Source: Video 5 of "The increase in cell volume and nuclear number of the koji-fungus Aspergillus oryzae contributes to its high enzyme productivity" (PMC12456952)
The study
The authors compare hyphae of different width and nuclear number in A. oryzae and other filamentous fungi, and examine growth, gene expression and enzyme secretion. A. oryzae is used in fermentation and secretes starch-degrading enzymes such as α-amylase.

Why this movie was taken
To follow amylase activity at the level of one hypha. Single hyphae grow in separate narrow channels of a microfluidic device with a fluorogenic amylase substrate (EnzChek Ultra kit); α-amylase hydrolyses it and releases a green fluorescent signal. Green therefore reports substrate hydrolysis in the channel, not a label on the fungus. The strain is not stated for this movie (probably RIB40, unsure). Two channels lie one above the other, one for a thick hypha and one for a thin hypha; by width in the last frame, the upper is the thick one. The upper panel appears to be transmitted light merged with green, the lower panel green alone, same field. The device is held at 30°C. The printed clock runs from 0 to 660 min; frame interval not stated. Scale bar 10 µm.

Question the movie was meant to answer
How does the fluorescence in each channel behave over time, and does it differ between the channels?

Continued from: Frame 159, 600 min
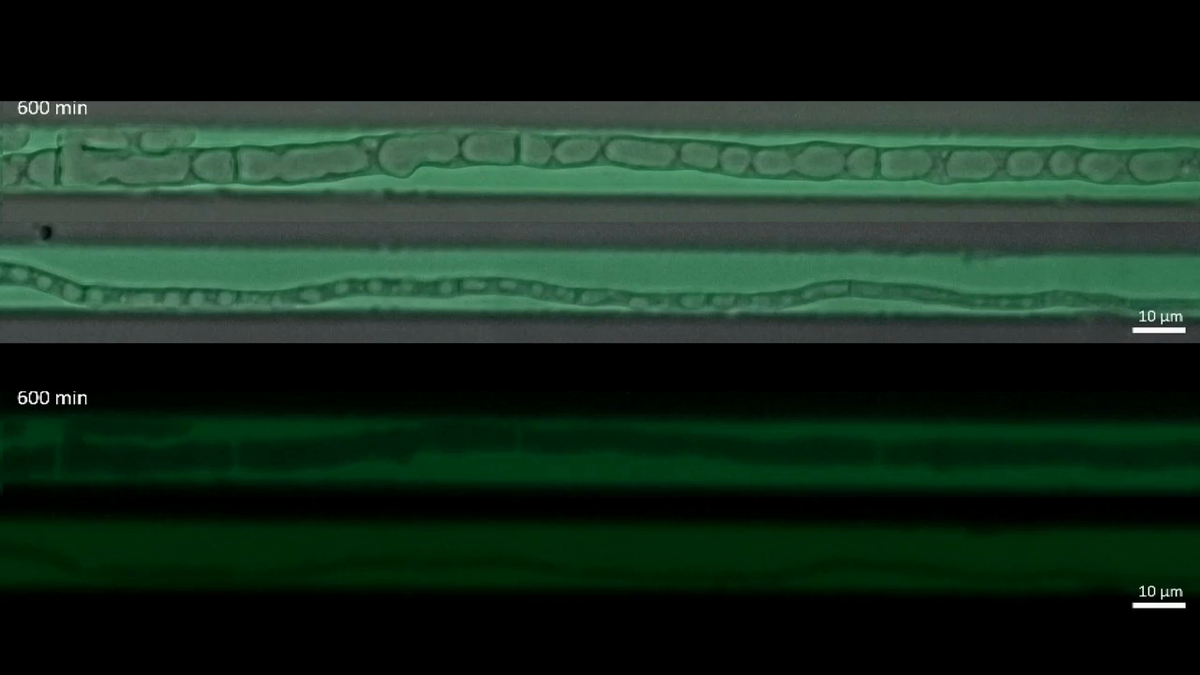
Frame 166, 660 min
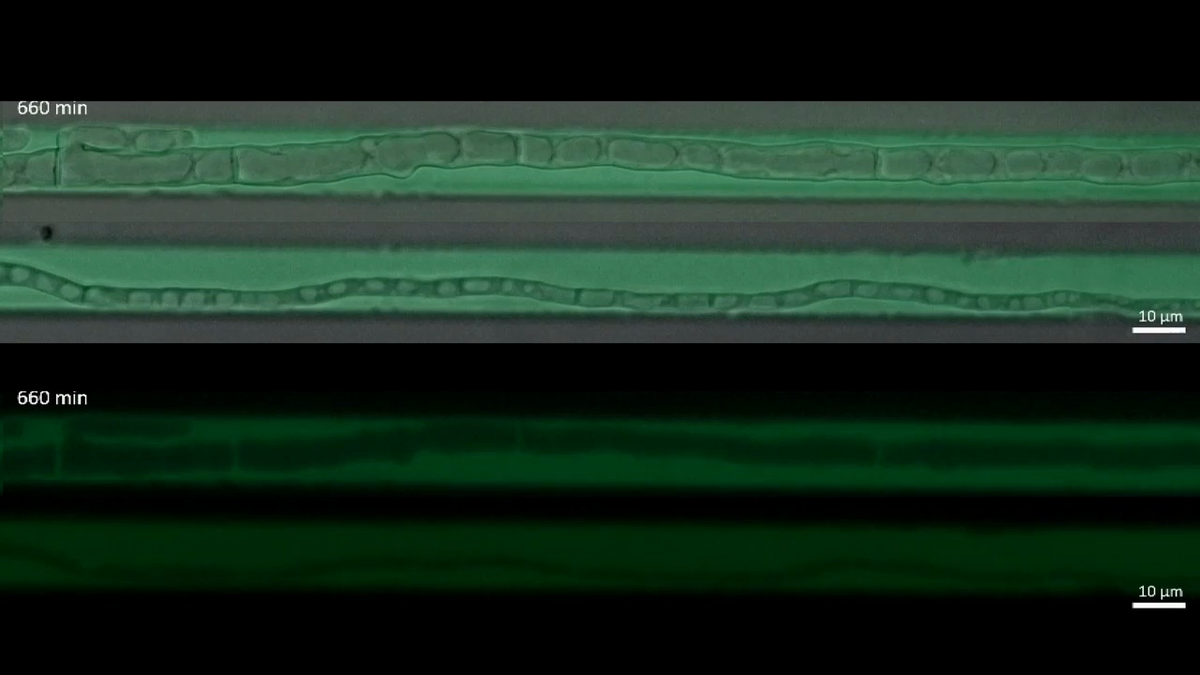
The thick hypha's vacuoles are still fusing. In the third compartment, the distal row of four or so rounded vacuoles has been replaced by one body about 29 µm long, ending at the septum ahead. The older compartments, already nearly full, changed little beyond loss of the waist in the recently joined vacuole, which supports remodelling that passes from old to young segments.

In the thin hypha, the crowded vacuoles now reach roughly 200 µm into the channel, some 45 µm farther than an hour ago, filling the stretch where only scattered small ones lay. A newly distinct cross-line lies midway between two septa that were about 53 µm apart, so a compartment has probably been divided again. Cytoplasm is probably moving on toward the unseen tip.

Substrate fluorescence beside the thick hypha has risen a further 5%, to about 40% above its starting level, against about 6% and no further gain beside the thin one. Neither hypha has a halo, but the thick one's septa are brighter still against its dark tube. Greater α-amylase output by the thick hypha is the likeliest cause; its far larger cell mass in the channel and smaller fluid volume would both add to the difference, and this is a single pair.

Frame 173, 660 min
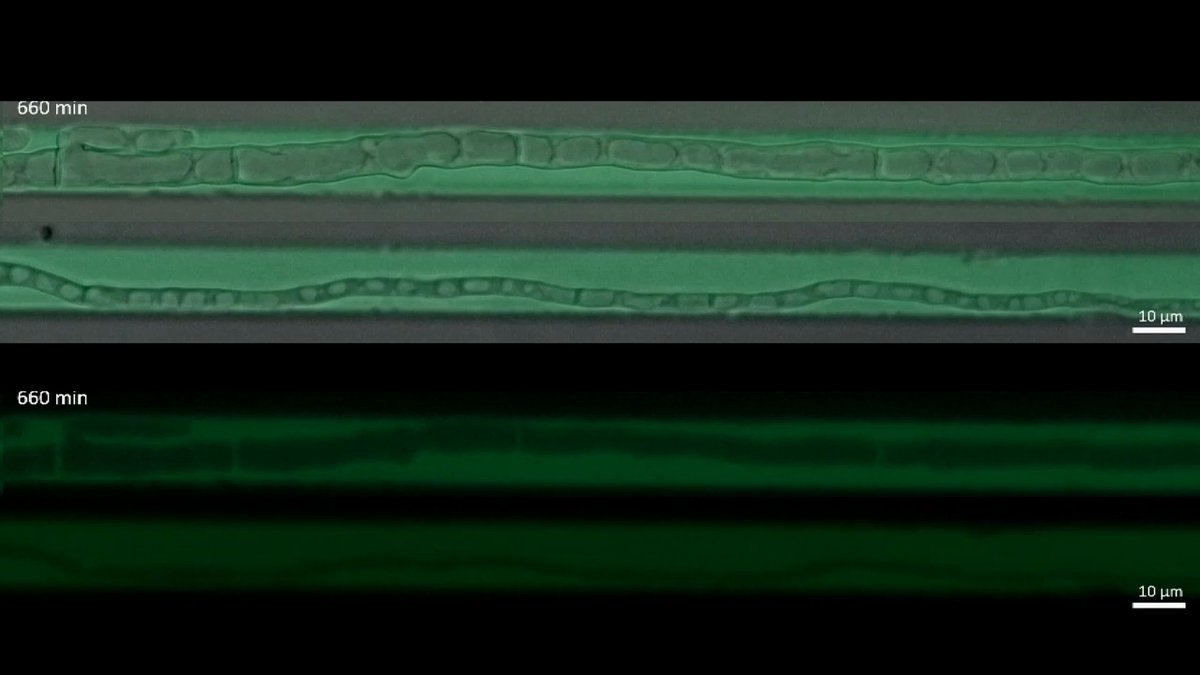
Neither hypha has visibly changed and substrate fluorescence is steady. The clock still reads 660 min, so this is the same final time point held on screen and does not mean that growth, vacuole fusion or secretion has stopped.

The held view shows that the medium beside the thick hypha ends plainly brighter than that beside the thin one in the fluorescence view, although the two were similar at the start. Greater accumulated hydrolysis, probably from more α-amylase secretion by the thick hypha, fits this ending, and the signal's evenness over most of the channel fits product that has diffused. The one clear local feature is the septa, which form bright bands across the dark tube. That would fit enzyme delivered to cross-walls as well as to tips, but also dye held in thickening walls or medium entering small gaps between compartments. Differences in cell mass and fluid volume remain alternatives for the contrast between channels, and one pair cannot show that width or nuclear number is the cause.

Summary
*A. oryzae* hyphae extend at their tips, where vesicles deliver wall material and, as known from filamentous fungi, much secreted enzyme. α-Amylase outside the cell frees dye from the substrate, and the product spreads through the channel. The thick hypha entered at 0 min, grew at 1.3 slowing to 1.0 µm/min through 180 min, and left the view by 240 min, leaving a short side branch that stalled. The thin one grew at about 0.3 µm/min at first, reached 0.7 by 420 min, and left by 480 min. Behind each tip the tube aged. Septa crossed the thick hypha from 180 min and the thin one from 360 min. Vacuoles filled the thick hypha by 300 min, then fused into bodies over 20 µm long between septa; the thin hypha followed, crowded with vacuoles by 660 min. Beside the thick hypha, substrate fluorescence dipped slightly as the cell displaced medium, then rose from 240–300 min to about 40% above its start. Beside the thin hypha it rose about 6%. The thick hypha's septa also became bright bands.

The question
The movie answers this largely, for one pair. Measured on screen against each channel's own start, fluorescence beside the thick hypha is near or below baseline through 240 min, then about 7% higher at 300, 12% at 360, 25% at 480 and 40% at 660 min, with a brief levelling at 540 min when focus shifted. Beside the thin hypha it reaches about 6% by 480–540 min and stays there. Empty stretches of both channels barely changed in the first two hours, so substrate alone does not explain the rise. Greater accumulated hydrolysis, probably from more secreted α-amylase, is the likeliest reading. However, the thick hypha entered first, has a branch and far more cell in the channel, leaves less fluid, and its channel is rendered differently. Screen brightness is not calibrated, so neither the true ratio nor output per cell volume is established. One pair cannot show that width is the cause.

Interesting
1. Product kept rising beside the thick hypha after its main tip had left, and its septa brightened about fourfold against the tube from 180 to 660 min, far more than the medium; the older ones led. Tagged α-amylase is known to flow to *A. oryzae* septa (PMC8303533), so septa may secrete. Dye held in ageing walls, gaps between compartments or focus could also brighten them, and product may arrive from elsewhere. Brightening: fairly sure; source: unsure. Test: image tagged α-amylase while replacing the medium.

2. Vacuoles ended at the septa, and the oldest compartments filled first. In old *A. oryzae* cells vacuoles can occupy nearly the whole volume, and autophagy recycles organelles and even nuclei (PMC3004950). Plugged septal pores could isolate compartments, or the wall may simply block large vacuoles. Pattern: fairly sure; plugging: a guess. Test: label vacuoles and Woronin bodies, and follow photoactivated cytoplasmic GFP across septa.

3. The thin hypha more than doubled its speed as its smooth apical cytoplasm lengthened, from about 60 µm at 300 min to 100 µm at 420 min. A longer vesicle-supplying region may drive growth: cells behind the tip support extension in *Trichoderma reesei* (PMC12069525), but cut-off apical compartments of *A. niger* that kept growing did not slow (PMC5519613). The hypha may also be maturing or widening nutrient access. Acceleration: sure; cause: unsure. Test: sever hyphae at set distances behind the tip and track nuclei and speed.

